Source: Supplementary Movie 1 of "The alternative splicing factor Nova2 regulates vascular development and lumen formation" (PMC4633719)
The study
The authors ask what Nova2, an alternative splicing regulator known from neurons, does in endothelial cells. They use cultured endothelial cells and zebrafish embryos, in which nova2 is knocked down with a morpholino (MO) or mutated.

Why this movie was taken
By its caption it is the control of a set of three time lapses (control MO; nova2 MO; nova2 MO plus MO-resistant nova2 mRNA). No treatment label is visible in the two frames checked, so the assignment rests on caption and file order. One living, anaesthetised Tg(fli1a:EGFP)y1 embryo, filmed from 22 hpf; green is EGFP in endothelial cells. Single panel, head left, dorsal up. Intersomitic vessels are the upright green structures; the dorsal aorta is ventral; the dorsal longitudinal anastomotic vessel (DLAV) position is dorsal. Confocal maximum projections of a 60 µm stack (5 µm steps), one every 10 min for about 15 h; printed clock 0 to 55800 s. No scale bar.

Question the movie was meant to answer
How do the intersomitic vessels and their filopodia behave over this period, and does this differ between vessels?

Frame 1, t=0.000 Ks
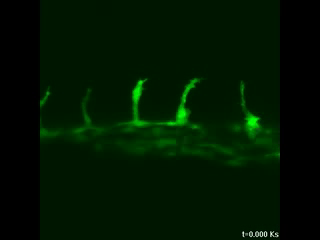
In the zebrafish trunk, endothelial cells of the dorsal aorta form intersomitic vessels by sprouting. From other work, VEGF from the somites draws out a tip cell at each somite boundary, while Dlll4–Notch signalling keeps its neighbours as followers. The tip cell probes the tissue with actin-rich filopodia, climbs dorsally with stalk cells trailing, then branches toward the head and tail to meet neighbouring sprouts and build the DLAV. fli1a-driven EGFP fills the endothelial cytoplasm, so it shows cell shape and position but not lumens, flow or Nova2 activity. This embryo, the control by its caption, should give the normal behaviour against which loss of Nova2 is judged.

At 22 hpf the sprouts are in mid-climb: five rise from the aortic roof, none has neighbours joined dorsally, and no DLAV is present. They already differ. In the third from the head, the thickest EGFP-rich part, probably a cell body, lies well up the stalk; in the two caudal ones it remains at the aorta while a slender process reaches ahead, suggesting that the leading cell extends before its bulk follows. Short spikes at the tips are probably filopodia. The two sprouts nearest the head are fainter, which could reflect EGFP level or depth rather than stage.

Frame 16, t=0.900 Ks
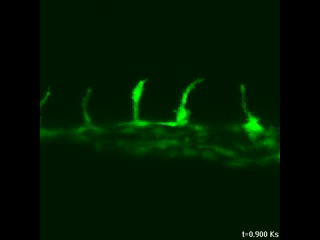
The sprouts remodel their surfaces over these 15 minutes without climbing measurably, so protrusion and net advance are separable on this timescale. In the fourth sprout, the upper process loses its jagged side spikes and becomes thinner and smoother, while small new spikes appear on the head-facing side of its thick base. Protrusive activity is therefore not confined to the tip. Actin-based filopodia typically turn over within minutes, so the lost and new spikes probably reflect ordinary assembly and collapse. At this sampling, individual filopodia cannot be followed.

The most caudal sprout's tip ends slightly lower and as a small knob, probably a partial retraction of its finest protrusion, although a tilt out of the projected stack could look similar. Its EGFP-rich base broadens along the aorta rather than moving up the process, so the bulk of the cell has not yet followed. The third sprout and the two fainter ones nearest the head barely change.

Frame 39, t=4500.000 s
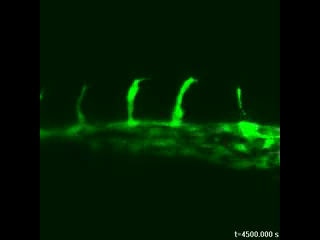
The neighbouring sprouts now take different courses, although no tip makes a clear dorsal gain over this hour. In the fourth sprout, cytoplasm fills the slender process: the basal bulge shrinks, the shaft thickens into a smoother column and its side spikes disappear. This supports the idea that the cell's bulk follows its leading process. The third sprout sends a fine, probably filopodial, process toward the tail from its tip. The stalled tips may lie near the horizontal myoseptum, where other work finds that the leading cell typically divides before one daughter climbs on (PMC8412281); no division is evident here.

The most caudal sprout weakens my earlier idea for that vessel. Its process and spiky base first fill out, then the neck thins to a beaded thread and almost vanishes, while the base loses its spikes and sinks back into the aortic roof. Perhaps the leading and basal parts are separate cells pulling apart, or one cell is retracting and leaving a fragment behind. A tether too thin to detect could remain. The shared headward shift is drift or trunk growth, not migration.

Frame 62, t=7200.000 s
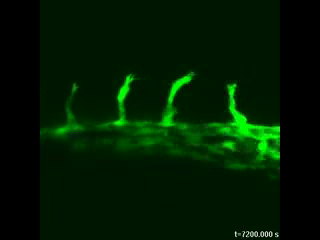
The most caudal sprout recovers: its base pushes back out of the aortic roof, a thin but continuous thread reaches the leading process, and within the next 15 minutes cytoplasm fills that thread into a solid shaft. By 7200 s its tip splays into a short fork, probably filopodial. This argues against my idea of a fragment left behind. A tether too thin to detect probably persisted, along which the same cell, or a follower, advanced; reconnection of two cells remains possible.

The third and fourth sprouts now gain a little height, so the stall is easing. The third replaces one dominant tailward process with a brush of several fine ones. The fourth lengthens toward the tail and its upper arm thickens, while its lower shaft dims and grows new tail-facing spikes. Probably the tip cell's bulk is moving up, leaving a protrusive follower or a thinned trailing end. The fainter sprout nearest the head forks its tip but barely rises. No neighbours touch yet.

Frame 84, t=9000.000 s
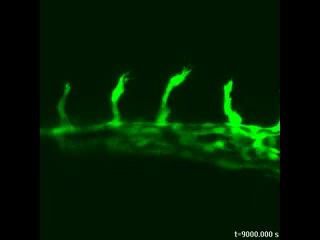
The sprouts are climbing again by moving cell mass behind an active tip, most clearly in the fourth. Its upper arm gathers into a swelling, probably the tip cell body, while the shaft just below thins and several filopodia fan out dorsally and toward the tail. The dimmer lower segment keeps its tail-facing bump, which fits a follower cell but could still be the tip cell's trailing end.

The most caudal sprout consolidates: within the first 15 minutes its forked tip becomes a narrower point and its slender shaft fills into a solid column, gaining a little height. Its base rounds into a bulb above the aortic roof, perhaps a second cell entering the sprout, though one cell with bulk still at its base would look similar.

The third sprout keeps its filopodial brush without a measurable rise, and the faint sprout loses its fork without rising, so protrusion alone does not ensure advance. Neighbouring tips remain unconnected.

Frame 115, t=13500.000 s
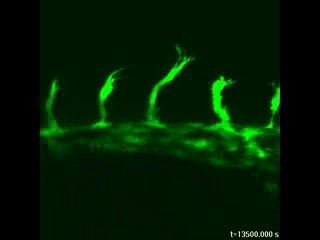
The sprouts are now advancing by drawing cell mass up behind their tips, and the fourth leads. Its filopodia reach farther dorsally throughout these 75 minutes, then the swollen cell body stretches into a slender column behind them, and its tail-facing basal bump fades. One long process now bends headward while others point tailward, perhaps early probing in both directions before DLAV branching.

In the fifth sprout, which I had been calling most caudal, the basal bulb shrinks as the column thickens and its top broadens and sends out a tailward process. Bulk has therefore moved from base to shaft with little height gained; this fits a second cell climbing or one cell drawing up its rear.

The third sprout carries three tailward filopodia, the uppermost much the longest, while its body barely rises. A sixth sprout entering caudally has its bulk high above a thin aortic neck, as the fifth once did, so this stage may be recurrent. No neighbours have joined.

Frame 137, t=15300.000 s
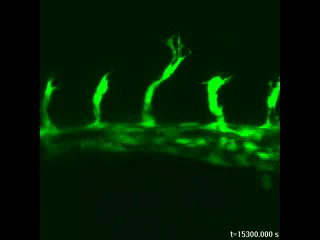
The fourth sprout's tip cell is probably scouting the future DLAV level before its body arrives. Its dorsal processes multiply in the first 15 minutes and then lengthen markedly, and the headward one broadens at its end, while the EGFP-rich body below barely rises. That body rounds up behind a pinched neck. Below it, a brighter column is now set off from the aortic foot by a dim gap, which favours a tip cell, a follower and a base cell over one stretched cell. Other work describes such an arrangement, but without nuclear or junction labels this remains a guess.

The fifth sprout stays at about the same height but lengthens its tailward filopodia, adds a headward one and thins near its base, so probing in both directions does not require a high position. The third withdraws its two lower tailward filopodia within 15 minutes and its bulk compacts, while the uppermost shortens, then reaches out again as a fine thread: side probes can be abandoned while the leading one persists. No neighbours have joined.

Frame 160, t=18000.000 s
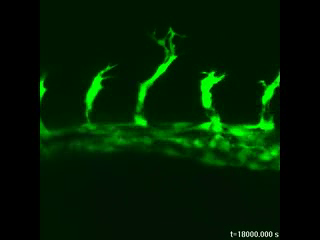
The sprouts are separating their climbing mass from the aorta, and the fifth now repeats the fourth's pattern. Its EGFP-rich column pulls up from the base, leaving a dim gap by 17100 s; over the next 15 minutes a bright stump pushes up from the aortic roof below. Probably a second cell is entering behind the leader, though a stretched cell with a bulky rear remains possible. Its top meanwhile broadens and bristles with filopodia, one headward and others tailward.

In the fourth sprout, the pinched neck fills into a continuous column, so that pinch alone was weak evidence for a boundary between tip and follower; the dim gap above the compact foot persists. Its dorsal processes draw together into a peak, then splay headward and tailward again, while the body below hardly rises.

The third thins its neck to a thread and rises slightly. It regrows a second tailward filopodium beneath its uppermost process, which lengthens and thickens, renewing the side probing it had withdrawn. No neighbours have joined.

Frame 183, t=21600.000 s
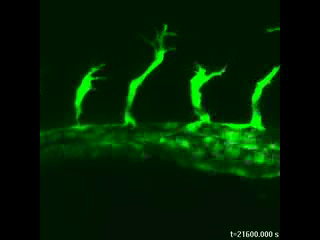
The sprouts are now turning exploratory filopodia into sturdier branches, most clearly in the fifth. Its spiky tailward extension gains cytoplasm and becomes a solid, longer arm by 21600 s, while its dorsal spikes stay short and its body rises only slightly. Probably one probe has been stabilised by adhesion and actin, committing the cell to lateral growth well below the fourth sprout's tip.

The fourth sprout's tailward process thickens into a hook, then its tip points dorsally again, so that choice is not yet fixed; its body edges upward as its shaft thins. The third keeps its tailward probes with little rise.

Pale strands still span the fifth's dim neck, and the sixth's neck fills while its foot broadens, so I should not have read dim gaps as separation. They could equally be stretched cytoplasm.

A headward-pointing process enters caudally near the fourth's tip level. It may be a DLAV branch of the sixth sprout, whose upper arm leaves the view below it, or of a neighbour farther toward the tail. No visible neighbours have joined.

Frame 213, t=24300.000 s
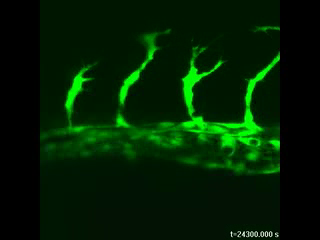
The fifth sprout resumes its climb by growing a second, dorsal arm. Short spikes on its crown lengthen by 22500 s, become a taller process by 23400 s and end in a forked, filopodial tip above the tailward arm. That arm persists but thins slightly, so I was wrong that stabilising it committed the cell to lateral growth. Its dim neck shrinks to a thread, then refills to the foot, again arguing against separation.

A cell in the fourth sprout's stalk probably divides. Cytoplasm gathers into a thick, compact body at the bend by 22500 s; at 23400 s a sharp cleft across the shaft splits it into two blocks, and by 24300 s only a notch remains. Elsewhere, stalk cells round up and furrow perpendicular to the sprout's axis (PMC4610218). Without a nuclear label, the boundary of two existing cells could look similar. Above, its filopodia merge into a broad, faint top with a tailward arm that no longer rises. This T-like form suggests lateral spreading near DLAV level, though part may be out of focus.

The sixth's neck fills, then narrows above its foot. The caudal process advances headward and forks. No visible neighbours have joined.

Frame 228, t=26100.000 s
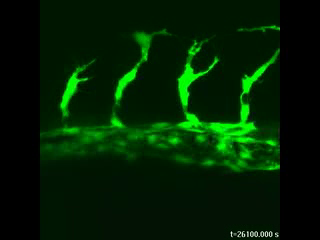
The sixth sprout opens a rounded, EGFP-poor space within its previously continuous stalk. By 25200 s the cytoplasm is interrupted there, with a thin strand along the headward side; by 26100 s a fine rim outlines both sides. This is probably a large vacuole or a local lumen, squeezing cytoplasm to the edge. In other zebrafish work, lumens arise within cells or between neighbours; EGFP alone cannot separate these, or exclude a gap bridged by two thin strands. I said EGFP does not show lumens, but a rimmed void can at least suggest one.

The fifth sprout's dorsal arm rises and branches into finer filopodia, one reaching tailward, while its tailward arm holds its form; its foot thickens below a narrow neck. The caudal process advances headward toward these filopodia, narrowing the gap without a clear join. The fourth keeps its T-shaped top, which gains EGFP signal without rising, consistent with more cytoplasm arriving there. The third changes little.

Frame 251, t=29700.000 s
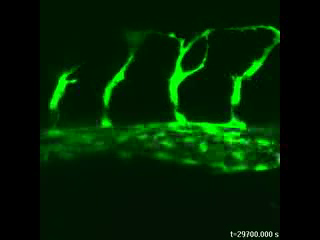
The sprouts begin to build the DLAV by meeting tip to tip. By 27900 s the fourth sprout's tailward process and the fifth's headward tip form a thin continuous line, which thickens by 28800 s; at 29700 s it is fainter but still traceable. This is probably filopodial contact that would precede a junction, though overlap in projection remains possible. The fifth's dorsal filopodia consolidate into headward and tailward arms. Its older tailward arm curves up, thins and appears to touch the newer one, closing a loop, perhaps self-contact before one route is pruned.

The caudal process now runs into the sixth sprout's upper arm, so it is probably that sprout's own DLAV branch. Only a small gap separates it from the fifth.

The sixth's rimmed void breaks into small gaps by 27000 s and fills by 27900 s, favouring a transient vacuole or cytoplasmic rearrangement over a stable lumen. Its column then pulls up from the foot, leaving a thread. The third's neck meanwhile opens into two fine strands around an EGFP-poor space, clearest from 28800 s, without the sprout climbing: a vacuole, early lumen or gap between two cells would all fit.

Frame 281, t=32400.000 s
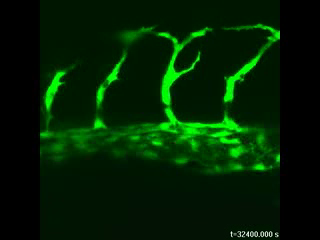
The fifth sprout prunes its extra route and reinforces the branches at DLAV level. Its lower tailward arm still reaches the upper one through a thin thread at 30600 s, but by 31500 s it ends freely, and the stub persists while the upper arm thickens. This supports my pruning guess: probably the weak contact failed to mature, and cytoplasm now favours the dorsal path.

Headward, the fourth–fifth link strengthens by 30600 s and both partners thicken. By 32400 s the fourth's process passes just dorsal to the fifth's arm, with faint signal between, so they may be overlapping before forming a junction; EGFP cannot show one. The sixth's branch still stops just short of the fifth.

Below, the fifth's foot lengthens into a column nearly meeting the mass above, perhaps a follower entering. The sixth fills the break at its kink, while its neck stays thin. The third's two-stranded neck narrows and fills by 32400 s, so its space was as transient as the sixth's void. A small EGFP-poor space appears at the fourth's bend from 31500 s; such spaces are therefore not peculiar to one stalk.

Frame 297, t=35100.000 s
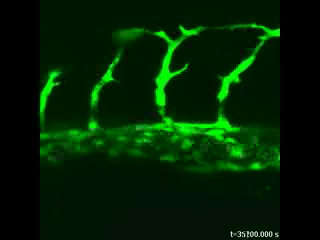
The fifth and sixth sprouts now link at DLAV level: their tips still stop just short of each other at 33300 s, but a thin continuous line joins them by 34200 s and remains at 35100 s. This is probably filopodial contact on its way to a junction, since EGFP alone cannot prove adhesion. As the link forms, the solid part of the fifth's abandoned lower arm shortens, trailing a thread at its tip, so the unconnected route is being retracted. Even so, the fifth raises a new dorsal spike near its tailward arm, so contact has not silenced protrusion.

The fourth–fifth link is now only a faint thread, while the fifth's headward arm shortens and thickens. Contact there persists but seems immature, or partly out of focus.

The fifth's basal column does not climb as a distinct follower: it narrows into a beaded neck above a squat foot, so my follower reading is weakened. Its cytoplasm may have moved up or drained back. The third's upper tailward process blurs and dims but stays faintly traceable, so it may be leaving the imaged depth rather than retracting; the sprout gains no clear height.

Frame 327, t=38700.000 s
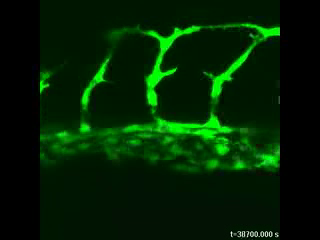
The DLAV is being consolidated as neighbouring sprouts strengthen the links they have made. Between the fourth and fifth, the faint thread becomes a continuous strand by 37800 s as the fifth's headward arm lengthens and thickens. The fourth's broad top meanwhile thins and dims, so its cytoplasm may be spreading along the link, though focus could contribute. The fifth–sixth bridge persists but stays thin, suggesting that links mature at different rates.

The fifth gathers cytoplasm at its dorsal fork while the shaft beneath narrows. The spike it raised near the tailward arm shrinks to a bump within 15 minutes, so that probe was not sustained. Its abandoned lower arm shortens only slightly, slower than the steady retraction I described.

Protrusion continues below the DLAV: the sixth extends a headward filopodium from its kink. Its dim neck widens into a pale column, perhaps thinly spread cytoplasm or an early lumen, while the fifth's neck remains beaded. The third drifts largely out of view.

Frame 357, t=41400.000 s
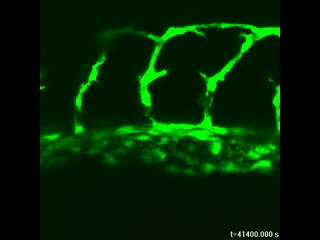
The fifth and sixth sprouts are turning their thin contact into a sturdier DLAV segment. The bridge thickens from 39600 s as cytoplasm leaves the fifth's fork and gathers in its tailward arm, while the sixth's dorsal junction also fills out. Probably both cells are extending along each other, though EGFP shows no junction. The fourth–fifth link stays continuous but thins, so its earlier strengthening was not steady. The fifth also grows a new ventral spike from its tailward arm by 40500 s, which lengthens further: protrusion continues beside a maturing link.

In the sixth's neck, a thin strand on the tail side increasingly borders a pale interior by 41400 s. This fits an early lumen or vacuole, but cytoplasm stretched into thin strands would look similar, and the sixth's previous void was transient. A dim body beside this neck, elongated at 39600 s and rounded by 40500 s, changes too fast for a stalk branch; it is probably a wandering fli1a-positive cell or out-of-focus signal. The fourth's shaft becomes irregular without advancing, while the fifth's abandoned lower arm persists, blunt. A seventh sprout enters caudally, bearing a small headward filopodium.

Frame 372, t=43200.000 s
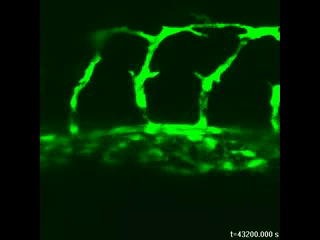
The sixth sprout shifts cytoplasm from its upper shaft into the DLAV. Its dorsal junction is still thick at 42300 s. By 43200 s the DLAV segment has broadened, with a blunt headward spur, while the shaft beneath tapers to a faint, nearly interrupted connection. Probably the leading cell is drawing its bulk into the DLAV, stretching its link to the stalk, though a cell boundary or small lumen there is possible.

The fifth–sixth bridge stays continuous with little net change in thickness, so the cytoplasm gathering at the sixth's corner has not yet spread across it. The fourth–fifth link thickens somewhat at its fifth-sprout end. The fifth's abandoned arm thins and shortens again while a headward spike grows opposite it, so retraction and fresh protrusion coexist on one stalk.

In the sixth's neck, bright strands now edge both sides and cross the pale interior. A mesh fits several vacuoles or stretched cytoplasm as well as a single open lumen.

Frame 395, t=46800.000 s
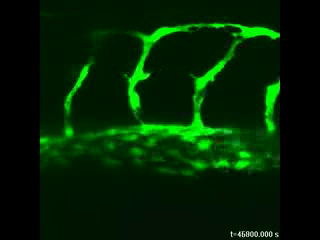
The fifth and sixth sprouts try out a second path beneath their DLAV link. From 44100 s thin, beaded strands tie the fifth's ventral spike to the bridge, enclosing an EGFP-poor space that is largest at 45000 s and shrinks again by 46800 s. At the sixth's end an open notch closes into a second such space by 46800 s. Probably parallel processes are meeting around unfilled gaps; small lumens are possible, but EGFP shows neither junctions nor flow. The middle of the bridge loses signal meanwhile, so the link is being rearranged rather than simply reinforced.

The sixth's upper shaft, nearly interrupted before, is now a paler but continuous column, weakening my idea that the leading cell was pulling away. Below, cytoplasm fills the lower neck and confines the meshed pale space to the upper part, so no open lumen has spread.

The fifth's abandoned arm re-extends a fine tip by 45000 s, then shortens: even a pruned branch keeps probing. Its foot flattens into the aortic roof, leaving only a thread, which argues further against a climbing follower. The fourth's shaft smooths, while its link to the fifth dims, perhaps through depth.

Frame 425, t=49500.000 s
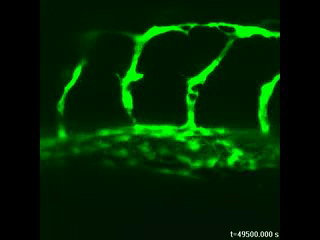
The sixth sprout remodels its neck: the meshed pale space resolves into separate pockets. By 48600 s one EGFP-poor pocket sits under the kink, cupped by brighter cytoplasm below; by 49500 s it opens as a notch on the tail side, leaving a head-side strand, with a small rimmed void beneath. Probably a vacuole-like space lost its thin outer wall while another formed or became clearer; strands of two cells looping around gaps would look similar. The lower neck narrows into a solid column, so no continuous lumen has spread. The headward spike above is boldest around 47700 s, then nearly disappears, as a short-lived filopodium would.

At DLAV level, the fifth–sixth bridge thins to a faint waist midway, weakest at 48600 s and only partly refilled by 49500 s, so its two halves nearly separate before recovering. The spaces at its ends keep sharp rims, the headward one changing from an open notch beside the fifth's ventral spike to a closed loop. This supports parallel processes joining around gaps, though local lumens remain possible. The fifth's abandoned arm and basal thread persist, and its link to the fourth stays faint.

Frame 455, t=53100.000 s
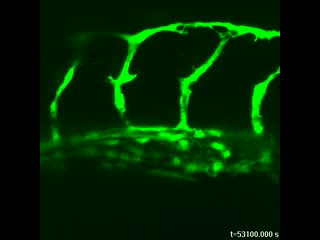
The sixth sprout replaces its separate pockets with one longer, EGFP-poor core. The tail-side notch closes by 50400 s, leaving a pale strip between two bright edges; by 53100 s it reaches farther down the neck, while the foot stays solid. Pockets may be merging into an early lumen, although two strands flanking a gap would look similar, and earlier voids here were transient. Above, its shaft refills evenly. The fifth–sixth bridge regains its waist by 50400 s and roughly doubles in thickness, probably as cytoplasm from both partners overlaps there. The sixth's DLAV junction opens into several small loops by 53100 s, with new ventral spikes just caudally. This fits continued joining of parallel processes, without showing a connected lumen.

The fifth's headward spike thickens and frays at its tip opposite the persistent abandoned arm, while its basal thread fades further, so its connection to the aorta remains tenuous. The loop beside its upper shaft at 51300 s is probably an embryo twitch during scanning, not a branch: the fourth's upper shaft shears at the same level, and both recover by 52200 s.

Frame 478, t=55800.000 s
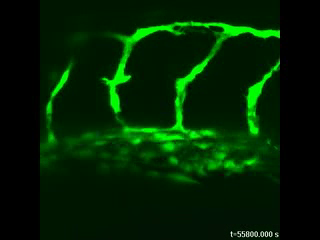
The DLAV is smoothing into a sturdier cord while the stalks below remain unevenly remodelled. At the sixth sprout's junction, the small loops give way to one elongated EGFP-poor space beside a filled corner, and the ventral spikes just caudally are gone by 54900 s. Parallel processes probably merged there as local protrusion quietened; the loop near the fifth persists.

The sixth's neck fills from below, leaving only a narrow slit under the kink, so the long pale core I described was not a stable lumen. The seventh keeps the pale band low in its stalk that it has shown since it came fully into view, now patchier, perhaps vacuoles or stretched cytoplasm.

The fifth's basal thread becomes a clear continuous strand to the aortic roof by 55800 s, so its connection survived its near disappearance. Its headward spike narrows, and its abandoned arm persists.

The film therefore ends with the fifth and sixth firmly linked but the fourth–fifth link barely traceable, stalks still differing and no continuous lumen shown. Comparison with nova2 MO needs the other movies.

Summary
Endothelial cells leave the dorsal aorta as sprouts, climb between somites, then branch along the body axis and join as the DLAV. In other work VEGF attracts the tip cells and Dll4–Notch holds back followers; EGFP here shows only cell shape. The sprouts were in mid-climb at 0 s and stalled until about 4500 s. By 7200 s several were rising again, filopodia probing ahead while cytoplasm gathered behind. The fourth's filopodia reached about DLAV level by 18000 s and its top had spread sideways by 24300 s; a cell in its stalk probably divided at 23400 s. The fifth built a tailward arm (21600 s), then a dorsal one (24300 s). Apparent contacts joined the fourth and fifth at 27900 s and the fifth and sixth at 34200 s, about 30 and 31.5 hpf by the clock, close to the 28–32 hpf reported elsewhere (PMC8412281). The fifth–sixth link thickened, nearly parted midway at 48600 s, then thickened again with loops, while the fifth's lower arm shortened to a stub. Stalks kept thinning and refilling to the end, 15.5 h by the clock. No continuous lumen was shown, and EGFP cannot prove junctions or flow.

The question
Partly answered. Intersomitic vessels climbed unevenly, linked dorsally and kept remodelling, and they clearly differed. At 26100 s the fourth had a T-shaped top, the fifth had two arms, the sixth had a dorsal branch, and the third remained low until it left view after about 38700 s, its upper process fading, so its outcome is unknown. By 55800 s the fifth–sixth link was thick, whereas the fourth–fifth link was barely traceable, perhaps through depth. Filopodia fanned from climbing tips (13500 s), some preceding thicker arms, others withdrawing. They also arose from stalks and persisted after contact. Clock steps of 15 minutes are too coarse to measure filopodial lifetimes. This single control cannot show a Nova2 effect; the authors' nova2 MO film also contains a sprout below the DLAV, so a low sprout alone is not diagnostic.

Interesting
First, sprout progress did not follow head-to-tail age: at 26100 s the third lay below the fourth and the more caudal sixth. Local guidance or Notch differences could explain this. The height difference is clear, its cause unknown; image more embryos with a Notch reporter and transplant labelled cells.

Second, the fifth's lower arm, the bends of the fourth, sixth and seventh, and the probable division all lie at similar heights. This may mark the horizontal myoseptum, where leading cells elsewhere typically divide (PMC8412281). I am moderately sure of the alignment, not the cause; label the myoseptum and nuclei, and test mutants lacking it.

Third, EGFP-poor spaces repeatedly opened and closed in the sixth's neck (26100, 41400 s), and also in the third's neck (28800 s) and the fourth's bend (33300 s); loops formed in the DLAV (55800 s). They could be vacuoles, unstable lumens or gaps between cells. The spaces are clear, their identity uncertain; combine membrane and ZO-1 reporters with fast imaging and injected dye.

